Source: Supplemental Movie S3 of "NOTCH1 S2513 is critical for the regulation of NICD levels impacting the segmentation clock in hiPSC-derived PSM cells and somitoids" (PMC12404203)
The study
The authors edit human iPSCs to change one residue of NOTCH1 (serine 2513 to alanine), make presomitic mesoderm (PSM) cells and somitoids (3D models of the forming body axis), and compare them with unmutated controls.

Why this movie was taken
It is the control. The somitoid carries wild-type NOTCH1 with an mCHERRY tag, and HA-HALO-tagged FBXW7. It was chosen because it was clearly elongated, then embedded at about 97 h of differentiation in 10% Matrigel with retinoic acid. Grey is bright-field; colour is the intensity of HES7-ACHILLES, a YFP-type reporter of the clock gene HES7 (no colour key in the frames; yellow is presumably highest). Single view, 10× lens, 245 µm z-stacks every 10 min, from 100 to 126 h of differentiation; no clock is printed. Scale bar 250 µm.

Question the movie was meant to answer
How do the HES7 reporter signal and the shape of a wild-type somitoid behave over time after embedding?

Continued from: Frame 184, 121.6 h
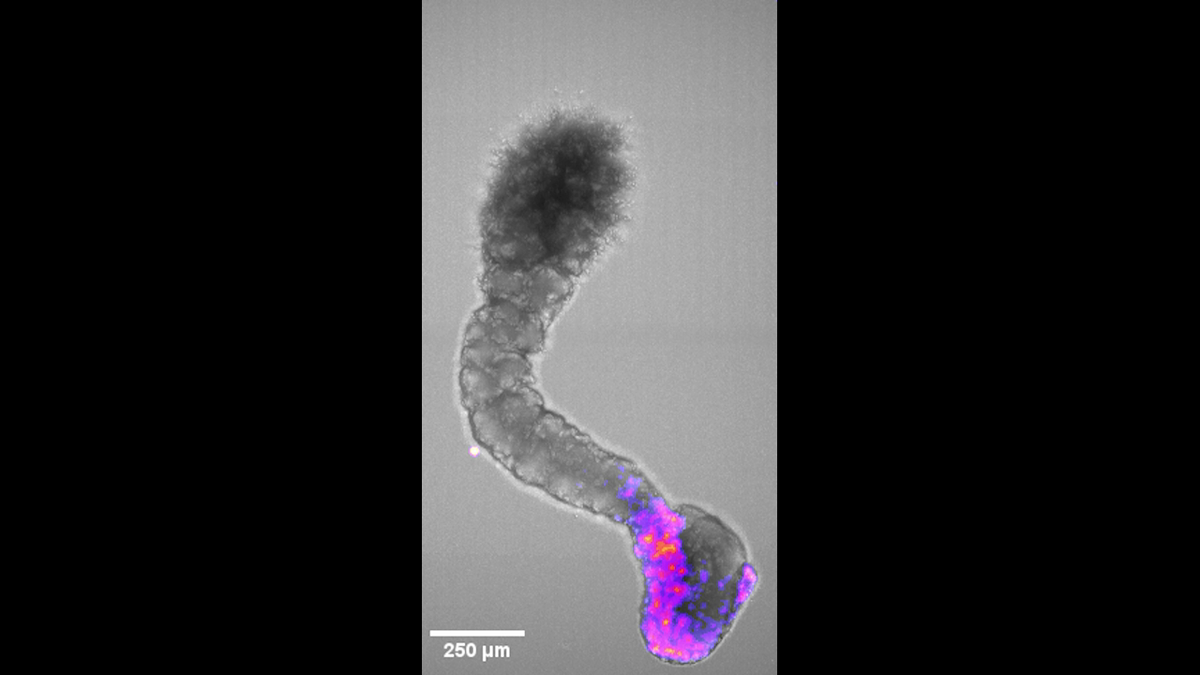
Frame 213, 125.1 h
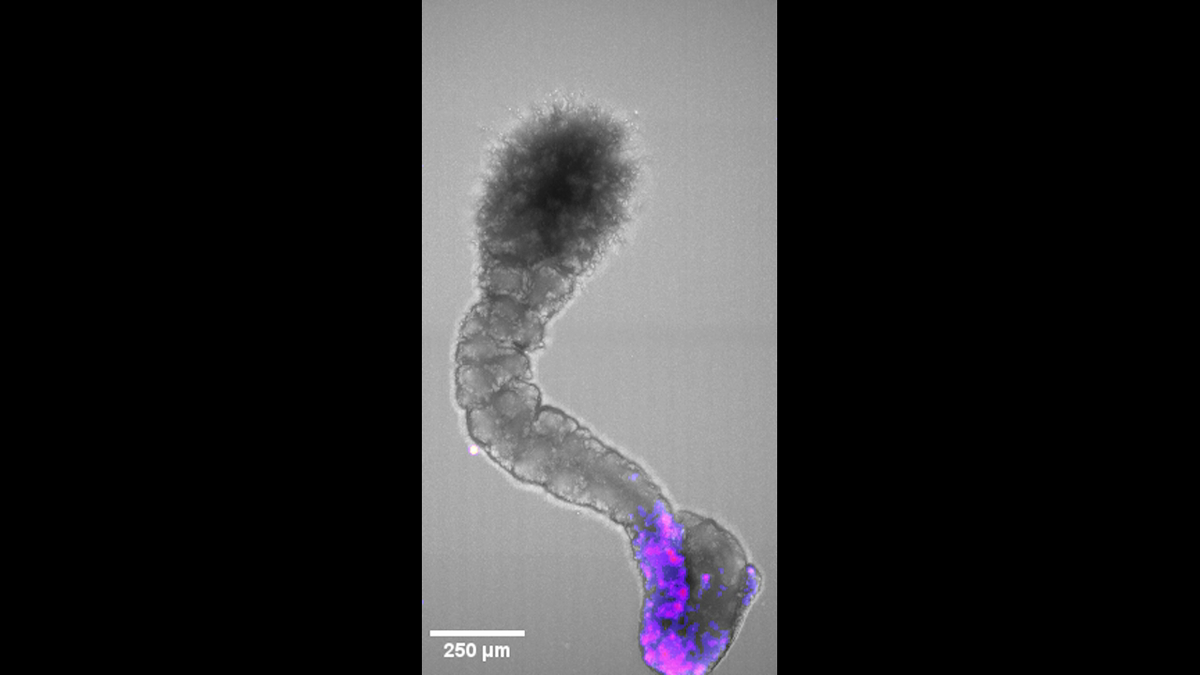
The PSM completes its sixth HES7 pulse, so the wild-type clock has held a period of about 4.4 h across six peaks without visible slowing. HES7-ACHILLES peaks around 122.2-122.8 h, falls quickly by 123.9 h and is low and patchy from 124.5 h. The pulse is the weakest yet, about 40% below the first in total signal, so the rhythm keeps its pace while its output declines. The neck and the cluster across the pocket crest near 122.2 h, while the tip stays strongest until about 123.4 h, again a short neck-to-tip lag. The pocket stays largely silent, apart from weak scattered cells near its posterior edge.

The weak group anterior to the neck breaks up by 122.8 h, just as the main domain peaks. The retreat of the anterior edge is therefore probably real PSM exit, not merely an unfinished pulse.

At the axis bend, a notch deepens into a cleft beside a rounding block, and shallower scallops follow posteriorly. Another somite boundary is probably maturing here, through epithelialisation and tissue constriction. The tip begins to leave the field at about 123 h, so elongation can no longer be fully measured.

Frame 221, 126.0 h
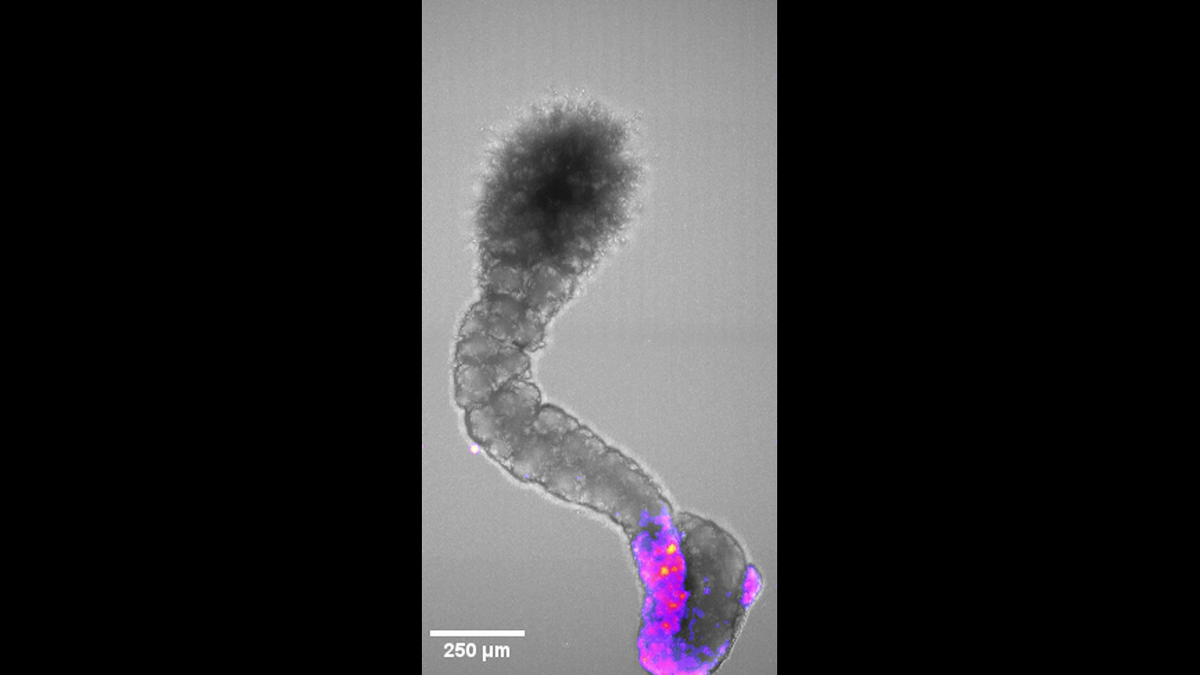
The PSM fires a seventh HES7 pulse, so the wild-type clock is still cycling at the end of the 26 h recording. HES7-ACHILLES stays low and patchy until about 125.4 h, then climbs steeply. The previous rise began near 121.0 h, so the interval again fits about 4.4 h, although this pulse's peak falls beyond the movie.

Cells just posterior to the neck rise first, at 125.5 h, and the bulb's flank follows by 125.9-126.0 h. The visible part of the tip strengthens less. This repeats the earlier neck-to-bulb phase lead. The small cluster across the pocket brightens with the main domain while the pocket stays nearly silent, so shared timing persists despite the gap; whether signalling couples them is unknown.

At the anterior margin, cells remain weak and a gap opens behind them as their posterior neighbours surge. They are probably leaving the PSM. Somite furrows persist, but no new boundary forms.

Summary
The PSM acts as a posterior oscillator that supplies cells to a segmenting axis. HES7 presumably represses its own gene after a delay and is rapidly destroyed, with NOTCH supporting each new pulse. HES7-ACHILLES peaks six times, near 100.7, 105.3, 109.4, 114.0, 118.2 and 122.5 h, averaging about 4.4 h apart, and begins a seventh rise at 125.5 h. The pace holds, but whole-domain peaks fall by about 40% from first to sixth; the tip dims while the neck keeps its amplitude, so uniform bleaching is unlikely to be the whole cause. Cells pulse nearly together, without a clear tip-to-anterior wave; in the last two pulses the neck rises before the tip, by up to an hour. The HES7 domain stays roughly 400-450 µm long while silent tissue anterior to it grows from about 0.65 to 1.3 mm, so the domain's anterior edge keeps pace with the advancing tip as cells probably leave the PSM. A pocket in the bulb dims from about 108 h and is nearly silent by 114 h. The axis lengthens from about 1.0 to 1.7 mm before the tip reaches the field edge near 123 h. Anterior to the HES7 domain, furrows appear by 106 h and new ones follow posteriorly near 108.5, 113 and 117-118 h, enclosing blocks about 100 µm long. These are probably epithelial somites forming in anterior-to-posterior order, close to one per clock cycle, as reported in other human somitoids (PMC9050736).

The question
The wild-type somitoid keeps oscillating at about 4.4 h without visible slowing but with falling output, while it elongates, narrows behind a posterior bulb and forms somite-like blocks. The movie answers this clearly for reporter rhythm and partly for shape. The bright domain at 100.0 h, the lows at 107.3 and 111.6 h and the renewed rises at 121.6 and 126.0 h show repeated cycling; the peak times come from the intervening frames. Furrows at 107.3 h and blocks by 126.0 h show segmentation. Final length cannot be measured, somite identity is unmarked, reporter amounts rest on an uncalibrated colour scale, and one control somitoid cannot show variability or the mutation's effect. NOTCH1 and FBXW7 levels are not displayed.

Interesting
1. The bulb's pocket loses HES7 signal while its smooth-edged tissue persists. It may have adopted another fate, such as neural (moderately sure that clock expression is lost, unsure of fate). Other somitoids hold neuromesodermal progenitors posteriorly and can form a smooth SOX2-positive epithelium when WNT activation is lowered (PMC9050736). Stain for TBX6, SOX2 and MEOX1, and trace its cells. A small cluster beyond it still pulses with the main domain, through coupling or shared starting phase; laser separation or NOTCH inhibition could distinguish these.

2. From about 114 h the anterior mass grows a fringe of fine projections, then darkens and widens, while the segmented stalk stays smooth. Cells may be becoming mesenchymal and invading Matrigel, though dying cells are possible (fairly sure of the change, unsure of cause). The study's other embedded somitoid (file S2embedded) does the same, so it is not peculiar to this sample. Track membrane-labelled cells and stain for vimentin, PAX1 and cleaved caspase-3.

3. Several blocks lie side by side by 118-121 h, suggesting that segments split into left and right columns (fairly sure of pairing, though overlap in depth could mislead). Most somites in other human somitoids also form as pairs, about 110 µm long (PMC9050736). Image F-actin and N-cadherin in 3D over time.

